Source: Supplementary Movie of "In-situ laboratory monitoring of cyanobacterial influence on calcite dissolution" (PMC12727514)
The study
The authors place living cyanobacteria (Chroococcidiopsis thermalis PCC 7203, cells about 4 µm across) on calcite crystals in a flow cell and follow cells and mineral surface in place with vertical scanning interferometry, which maps surface height. They vary the solution's calcite saturation (Ω; below 1 favours dissolution) and the starting surface.

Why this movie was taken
It shows a representative region from Experiment #1: polished, not pre-etched calcite, in calcium-free solution (Ω = 0.0) flowing at 10 mL/h, 20 °C, constant room light. Single panel, a false-colour height map seen from above; no colour key, clock or scale bar is printed. No fluorescent label is used. Because of their refractive index, cells are read by the instrument as false depressions, so they look lower than the calcite; blue and green are probably low, red and pink high. Experiments lasted about 24 h with images every 5 min; the movie's exact frame interval is not stated. Imaged regions were 400 × 400 µm, but this view may be cropped.

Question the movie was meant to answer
How does cell coverage of the calcite change over time, if at all, and how does surface height evolve in covered and bare areas?

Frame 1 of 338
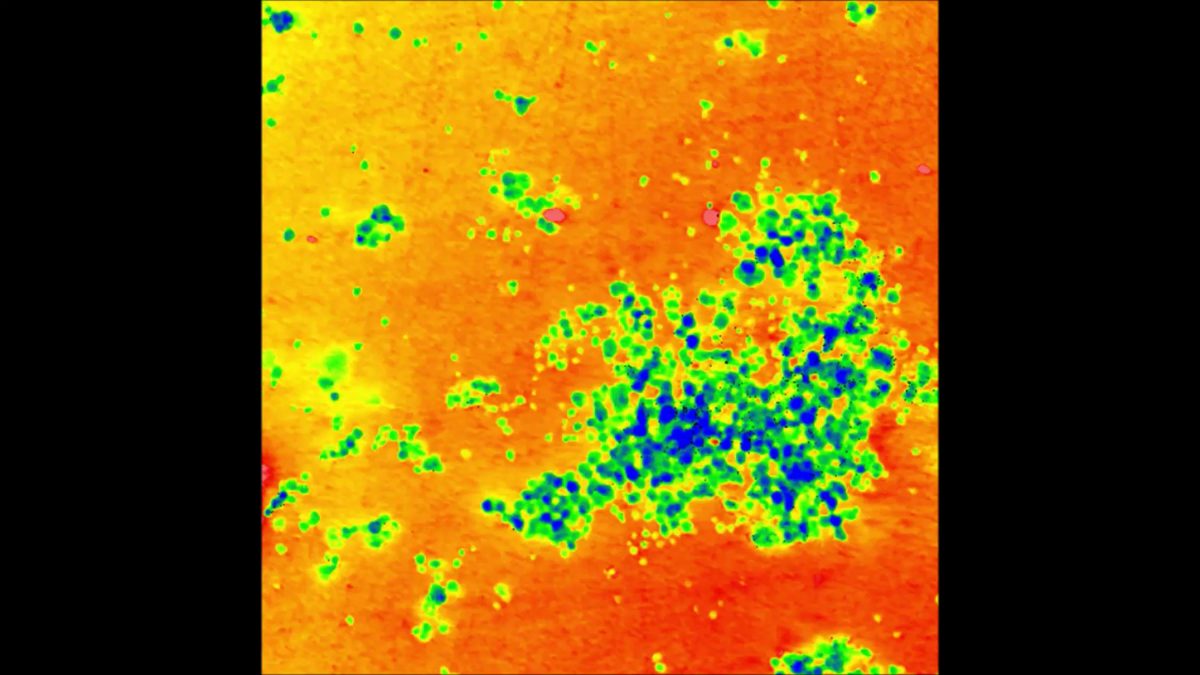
Two partners meet here: a polished calcite face and living *Chroococcidiopsis*, a coccoid, non-gliding cyanobacterium. In this genus, cells divide in several planes and stay bound by sheath and extracellular polymer, so they typically form packets and clumps. Calcium-free flow keeps the solution strongly undersaturated, so calcium and carbonate should leave the crystal, usually fastest at defects and steps, where etch pits open. Cells could slow this by covering reactive sites and limiting exchange with the flow. They could also alter it chemically: photosynthesis consumes inorganic carbon and raises local pH, respiration does the reverse, and polymers bind calcium. The experiment asks which influence shows, and whether the cells stay put.

At the start, the cells are already settled very unevenly. One large, porous aggregate dominates, surrounded by small clumps and single cells, with much of the calcite bare. The cells register as false depressions, so the deepest readings inside the aggregate probably mark larger or stacked cells, not holes in the mineral. The faint, shallow spots around it could be small cells, residue or shallow surface defects. Bare calcite is fairly smooth apart from a gentle gradient and a few broad undulations, with no obvious field of faceted pits, so extensive dissolution relief has not yet developed.

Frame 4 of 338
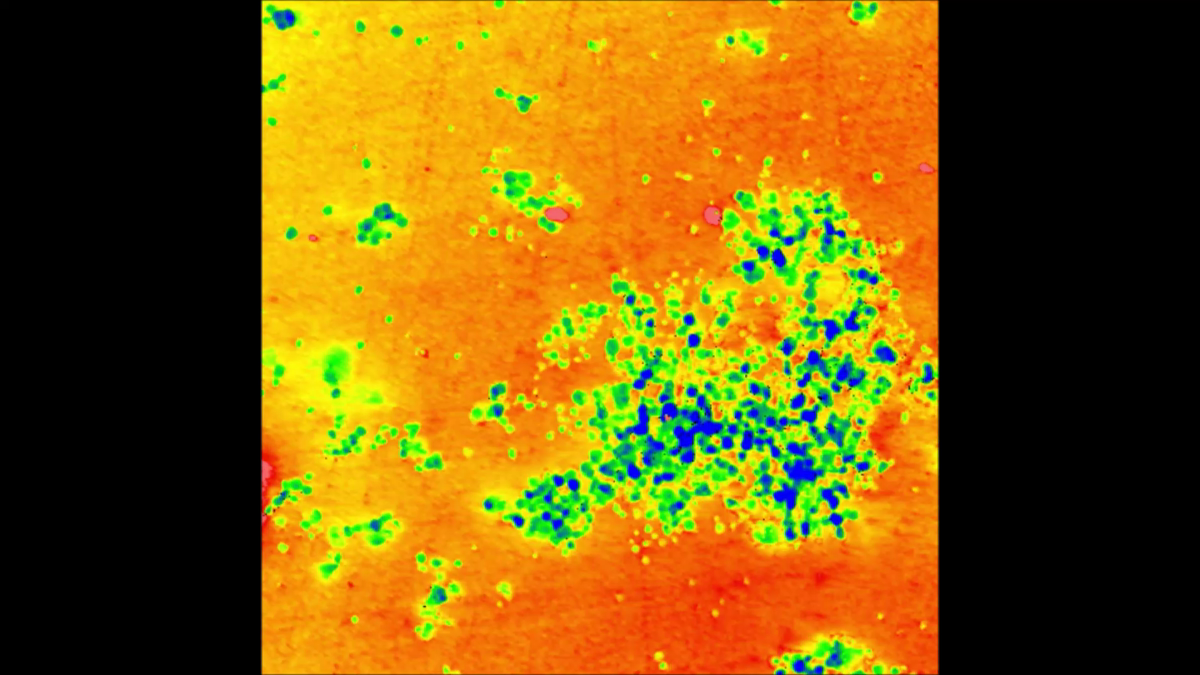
The cells mostly keep their places, but the aggregate now reads as more open. Its interior and the flank farthest from the small scattered clumps resolve into separate cells with more calcite-level readings between them, while its footprint and many of its deepest cells persist. The first three maps are identical, so this change falls within one frame step, about 5 minutes at the assumed interval. That is too fast for growth. Because most cells are found at the same sites and mainly the ground between them reads shallower, a change in focus or measurement is the likelier cause; flow may still have lifted a few weakly bound cells.

Some cells did move. Part of the flank nearest the bare margin has rearranged around a small opening, a small clump beside the aggregate has regrouped from a spread patch into a tighter cluster, and an isolated cell above it is gone. Most other clumps hold their places, so attachment strength seems to vary from cell to cell. This species does not glide, so passive displacement is the likelier cause.

The bare calcite still shows no clear pits, so any dissolution remains too small or too uniform to recognise here.

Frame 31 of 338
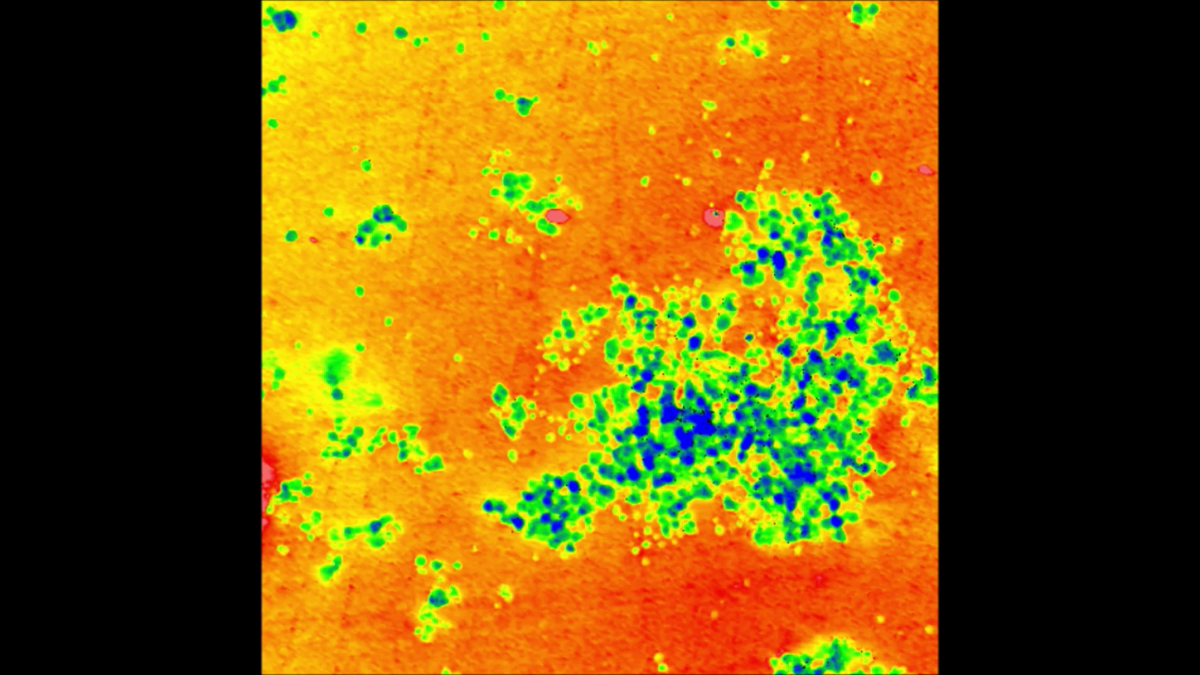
The cells have barely moved; the aggregate only seemed to open and close. Its interior and right-hand lobe regain their cell-depth readings in the very next frame, within about 5 minutes at 5 minutes per frame, with the cells at the same sites as before. Loose cells resettling into exactly the same gaps would be unlikely, and division far too slow, so the opening was probably a measurement effect. This removes my earlier idea that flow may have stripped cells from the interior.

The real movements were smaller and they lasted: the small opening in the flank, the missing isolated cell and the regrouped clump beside the aggregate all remain, though that clump reshapes a little more. For the rest of this interval, a little over two hours, the aggregate's outline, its total coverage and most outlying clumps hardly change. Attachment, probably through sheath and polymer, therefore largely withstands this flow.

Bare calcite looks slightly grainier but has no distinct pits. That may be early fine-scale roughening, but it is too weak to separate from noise.

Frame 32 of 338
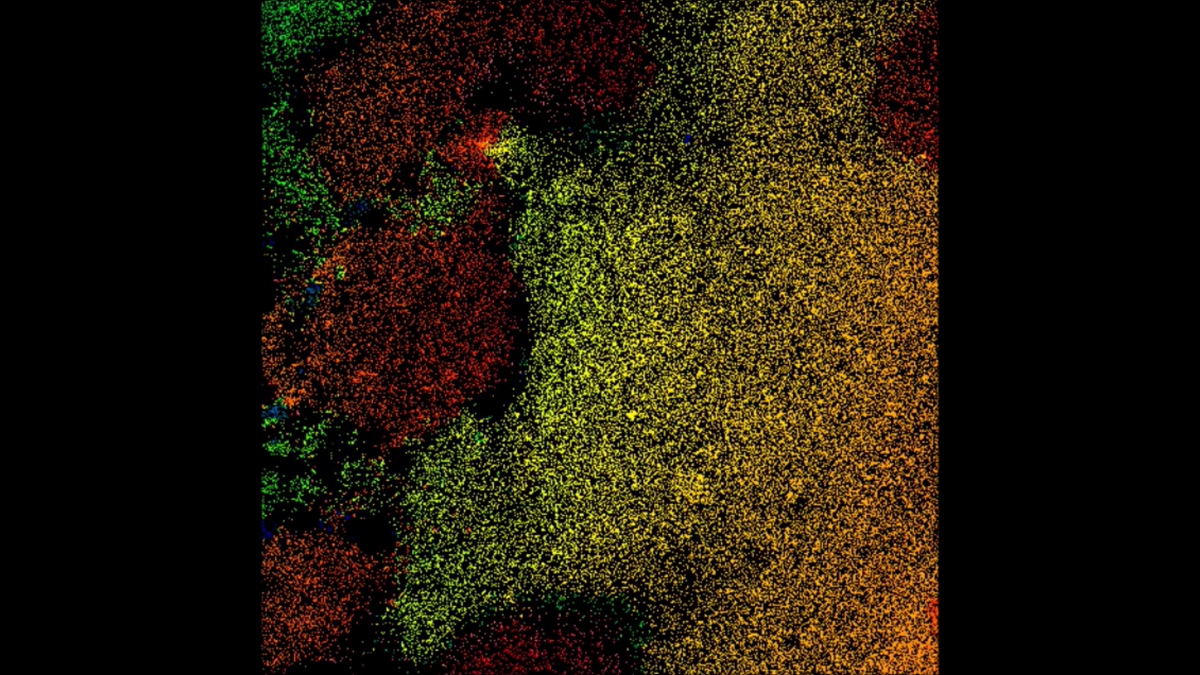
The state of the cells and calcite can't be read in this frame, because the interferometer has lost the surface. Both the aggregate and the smooth mineral around it are replaced by sparse, speckled height readings in broad patches that follow neither the cell clumps nor the earlier calcite relief. Cells leaving would have exposed continuous calcite, and dissolution would have lowered or pitted the mineral while leaving most clumps recognisable. Neither would erase cells and crystal together within one frame, so this is not evidence of detachment, death or sudden dissolution.

A focus or scan failure, or a bubble in the flow cell, could explain it, but the frame cannot separate these. The distinction matters biologically: in other biofilm systems, a passing air–water interface can strip weakly attached cells, whereas a failed scan would leave them untouched. If the same clumps reappear in place, their sheath and polymer attachment probably held throughout.

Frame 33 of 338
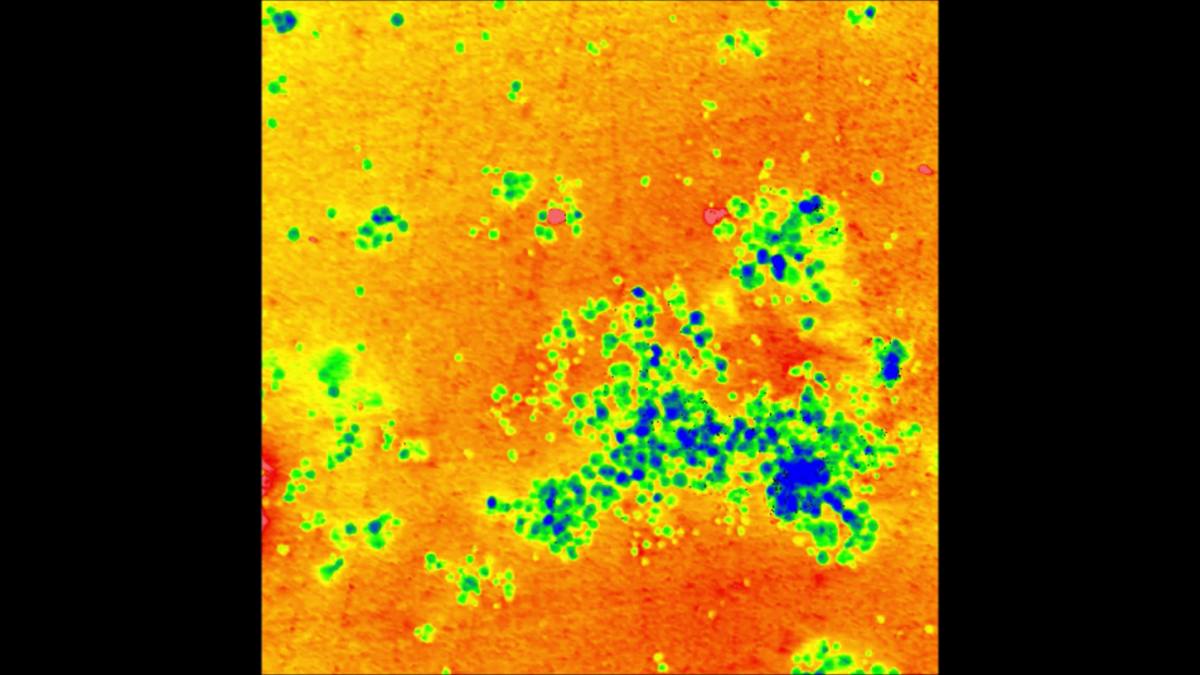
The cells have been redistributed during the lost reading: this is the first large upheaval. Across the two frame steps around it, about 10 minutes at 5 minutes each, the area read as cells falls by about a fifth. The flank that joined the right-hand lobe to the upper part of the aggregate has gone, leaving that upper part as a separate neighbouring clump. The lobe has drawn together into a broad patch of very deep readings, with missing points along its edge, probably crowded or stacked cells. A compact outer clump now stands alone toward the right margin, and several small groups on the far side have been reshaped. The high spots in the mineral stayed put, so the cells moved, not the view, and growth is far too slow to explain it.

A passing bubble would explain both the failed map and the move, though it is not seen directly. In early *Pseudomonas* biofilms, a bubble scrapes cells off and rearranges others (PMC5460265). Polymer evidently did not hold every cell, but the rest of the main aggregate and many outlying cells stayed attached.

The newly exposed calcite is uneven, higher between lobe and clump and lower beside the clump, without distinct pits or a clear raised footprint.

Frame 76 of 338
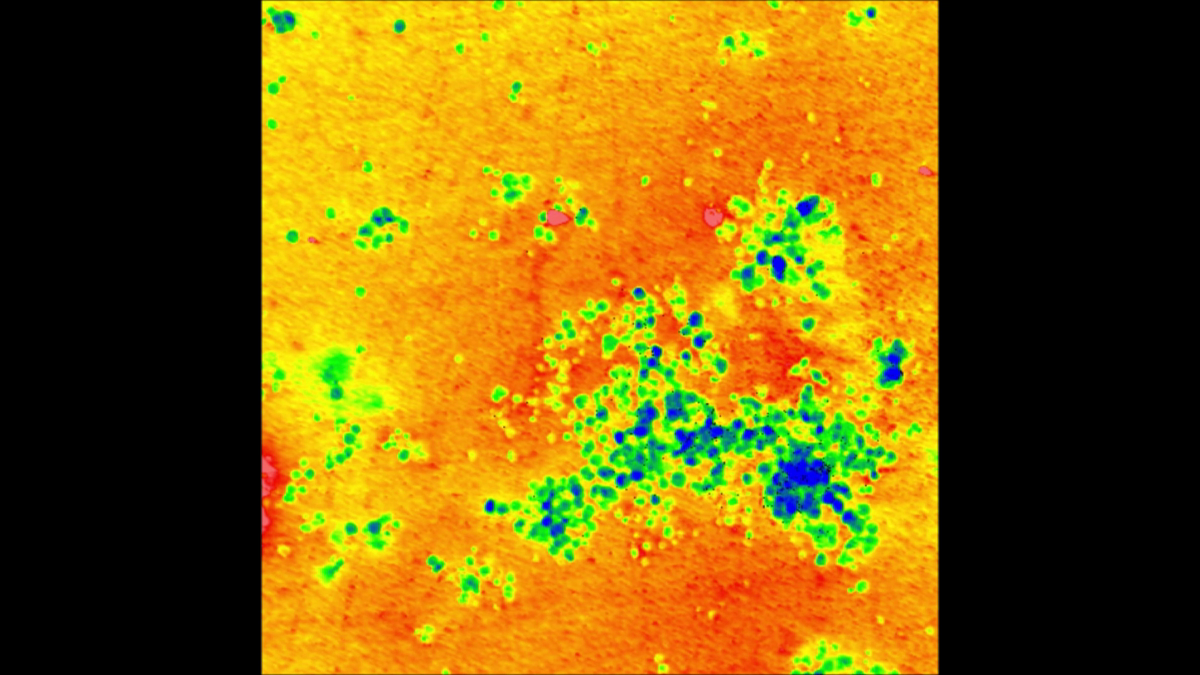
The attached community is mostly holding its ground, with small local rearrangements rather than spreading or washing away. Over these 43 frames (about 3.6 hours at 5 minutes each), the main aggregate, its neighbouring clump and most outlying cells keep their positions, so sheath and polymer attachment probably resists this flow.

A small cell group appears late on bare calcite just beyond the right-hand lobe and stays there. It arrives within about seven frames, too fast for division, so it was probably carried in and stuck, either from the nearby lobe or from upstream. A few small groups elsewhere shift by about a cell width or less. The lobe's deepest patch breaks into mixed, speckled readings, so its cells may have rearranged, though crowded cells are measured poorly.

Bare calcite has gained a slightly clearer slanted grain, but no distinct pits. This could be fine dissolution roughening. Even lowering of the whole face could go unseen if each map is levelled to itself.

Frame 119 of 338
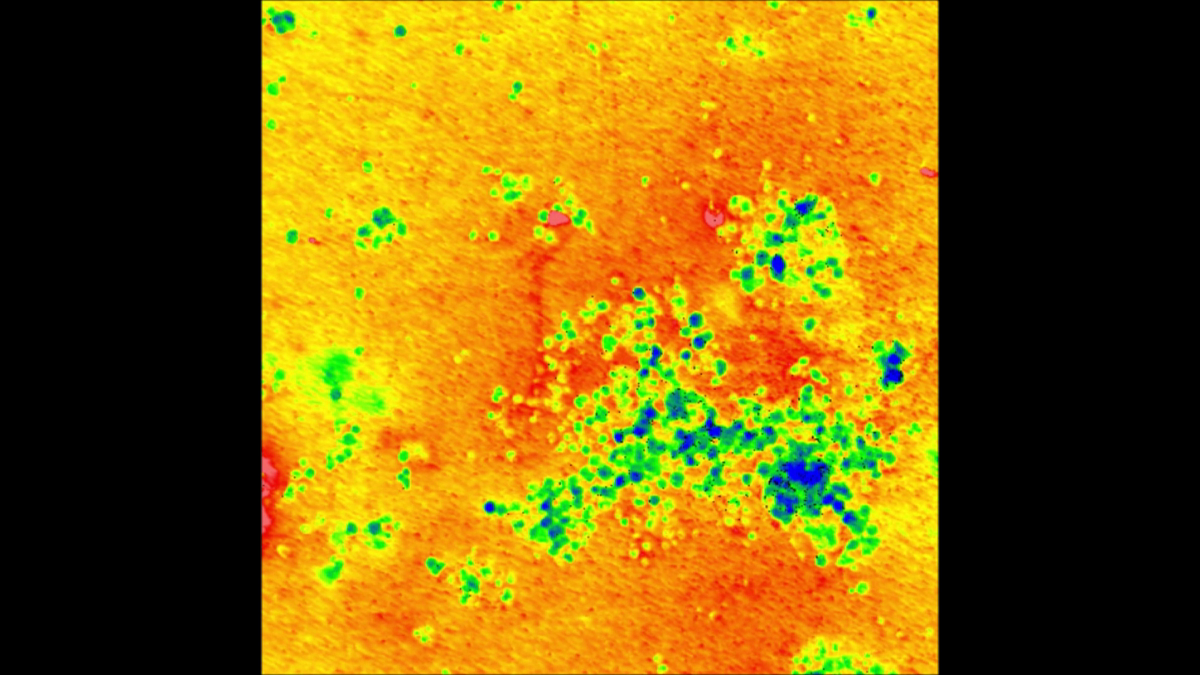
The community still neither spreads nor washes away. Over these 43 frames (about 3.6 hours at 5 minutes each), the main aggregate, its neighbouring clump and most outlying cells keep their places, so coverage is nearly constant and polymer attachment seems to hold. One small group on the side far from the right-hand lobe rearranges by a cell or two, probably by passive slippage.

What changes gradually is apparent cell depth. Several deep readings in the lobe, the neighbouring clump and the lower-left end of the aggregate become shallower, while missing points increase. Stacked cells may be flattening or slipping off, or their optical properties may be changing. Alternatively, bare calcite could be dissolving faster than covered calcite, reducing the false depressions; this map cannot separate these.

The bare calcite's slanted grain is now clearer, and a straight raised line left of the aggregate is more distinct. That persistence favours slow dissolution etching the polished surface, perhaps along polishing marks or crystal defects, although no distinct pits have opened.

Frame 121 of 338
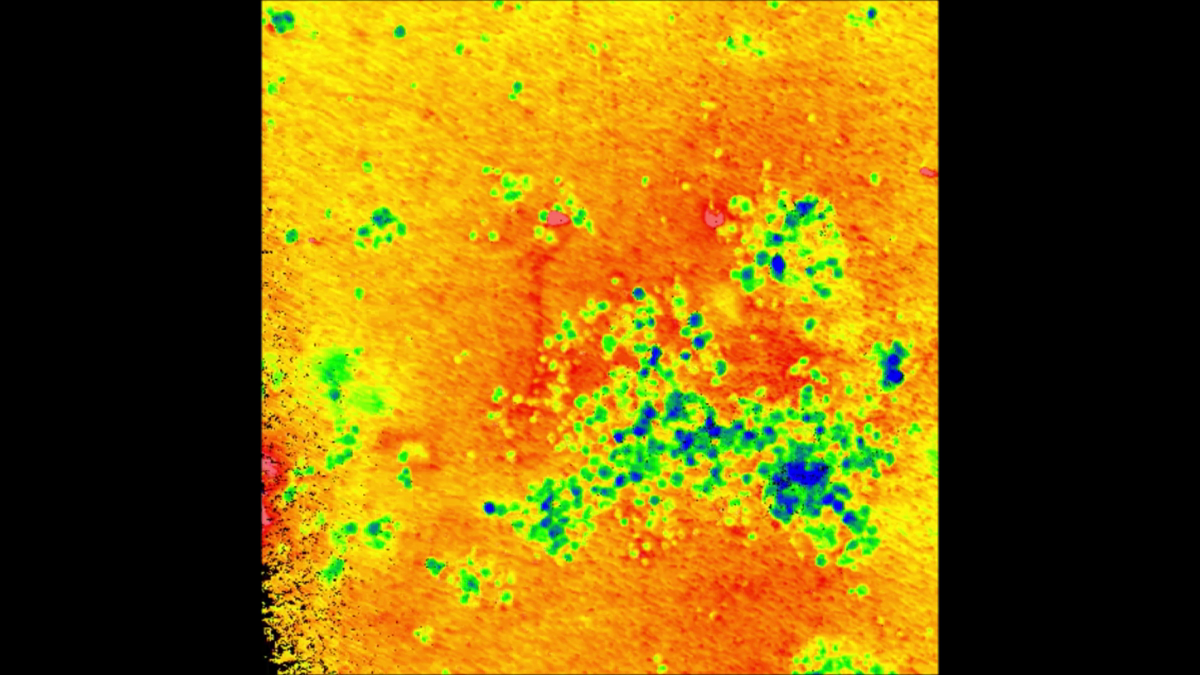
The cells and calcite away from the affected edge appear unchanged over these two frames (about 10 minutes at 5 minutes each). The main aggregate, its right-hand lobe and the neighbouring clump keep their arrangement, and the bare mineral keeps its slanted grain.

Along the left edge, height readings drop out abruptly in the last frame, most densely toward the lower corner and fading inward. Both bare calcite and cell-covered spots are affected, and most clumps there remain recognisable, so neither detachment nor sudden dissolution fits. Some edge cells look paler or reshaped, but they cannot be followed reliably through the poor signal.

The graded, one-sided loss could come from a bubble's edge, something drifting above the surface, or uneven focus. A bubble would matter most: it could locally block the undersaturated flow, slowing dissolution, and its moving edge could pull on weakly bound cells. Whether those cells reappear in place will test their attachment only if a bubble really touched them.

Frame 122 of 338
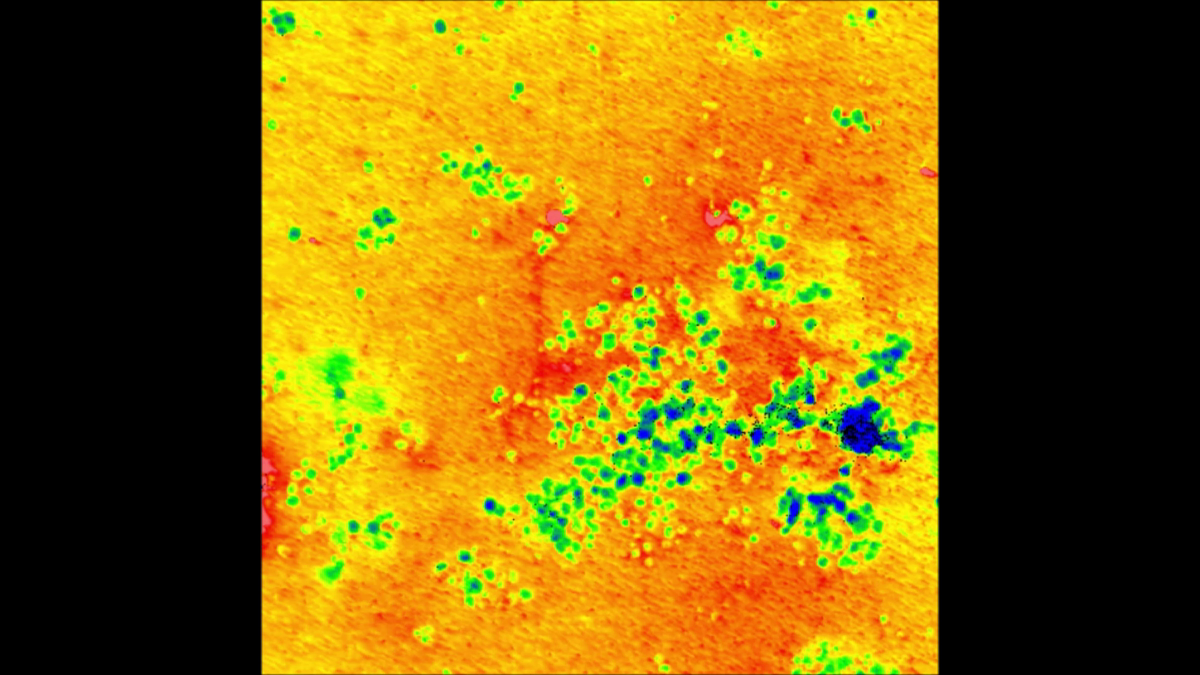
The cells have been abruptly torn loose and regrouped within one frame (about 5 minutes at the assumed interval), the second such upheaval after the one around the lost reading. The right-hand lobe has split into a dense, deep cluster nearer the outer clump and a detached remnant below, with calcite exposed between them. The neighbouring clump has lost much of its far side, and new groups sit on formerly bare calcite above the aggregate. The total area read as cells falls only slightly, so this is mainly redistribution. The fixed mineral landmarks stay put, so the view did not shift, and the change is far too fast for division.

Left-edge readings have returned with most clumps nearby, some reshaped. As before, displaced cells follow directly on lost readings, which makes a passing bubble or flow surge more likely than a mere focus fault, though neither is seen directly. Polymer held cells against steady flow but not this force; some groups probably moved as cohesive pieces.

The newly uncovered calcite shows no obvious pit or raised, protected footprint, so any cell effect on dissolution remains unresolved here.

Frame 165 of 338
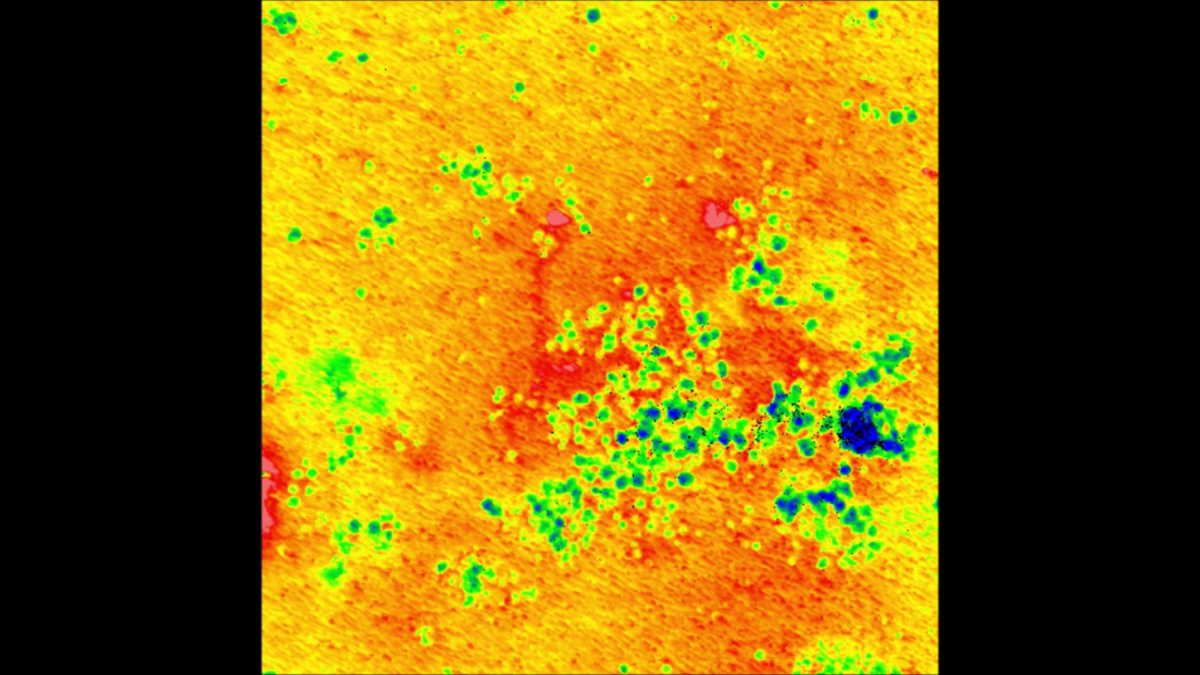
The community has settled again after the disruption, and the dense cluster and its detached remnant hold in place for about 3.6 hours (at 5 minutes per frame). Most cells are therefore still anchored, probably by sheath and polymer.

A minority moves stepwise. Above the aggregate, what appears to be one small cell packet shifts along bare calcite, pauses, then makes a longer jump. A group near the upper right strings out the same way, and two small cell groups appear at the upper left. This shared direction suggests flow dragging weakly held cells between brief attachments, not motility or division. Elsewhere, a few clumps lose a cell or two, and a cell joins the dense cluster's edge.

Calcite relief strengthens gradually: the slanted grain sharpens, the straight ridge and a high spot above the aggregate stand out more, and the bare right margin reads lower. Bare calcite close to the aggregate also rises steadily relative to distant calcite, the contrast nearly doubling. Slower dissolution near cells could produce this, but resistant mineral along the ridge and high spots could too. No faceted pits have opened, and no footprint of individual cells is recognisable.

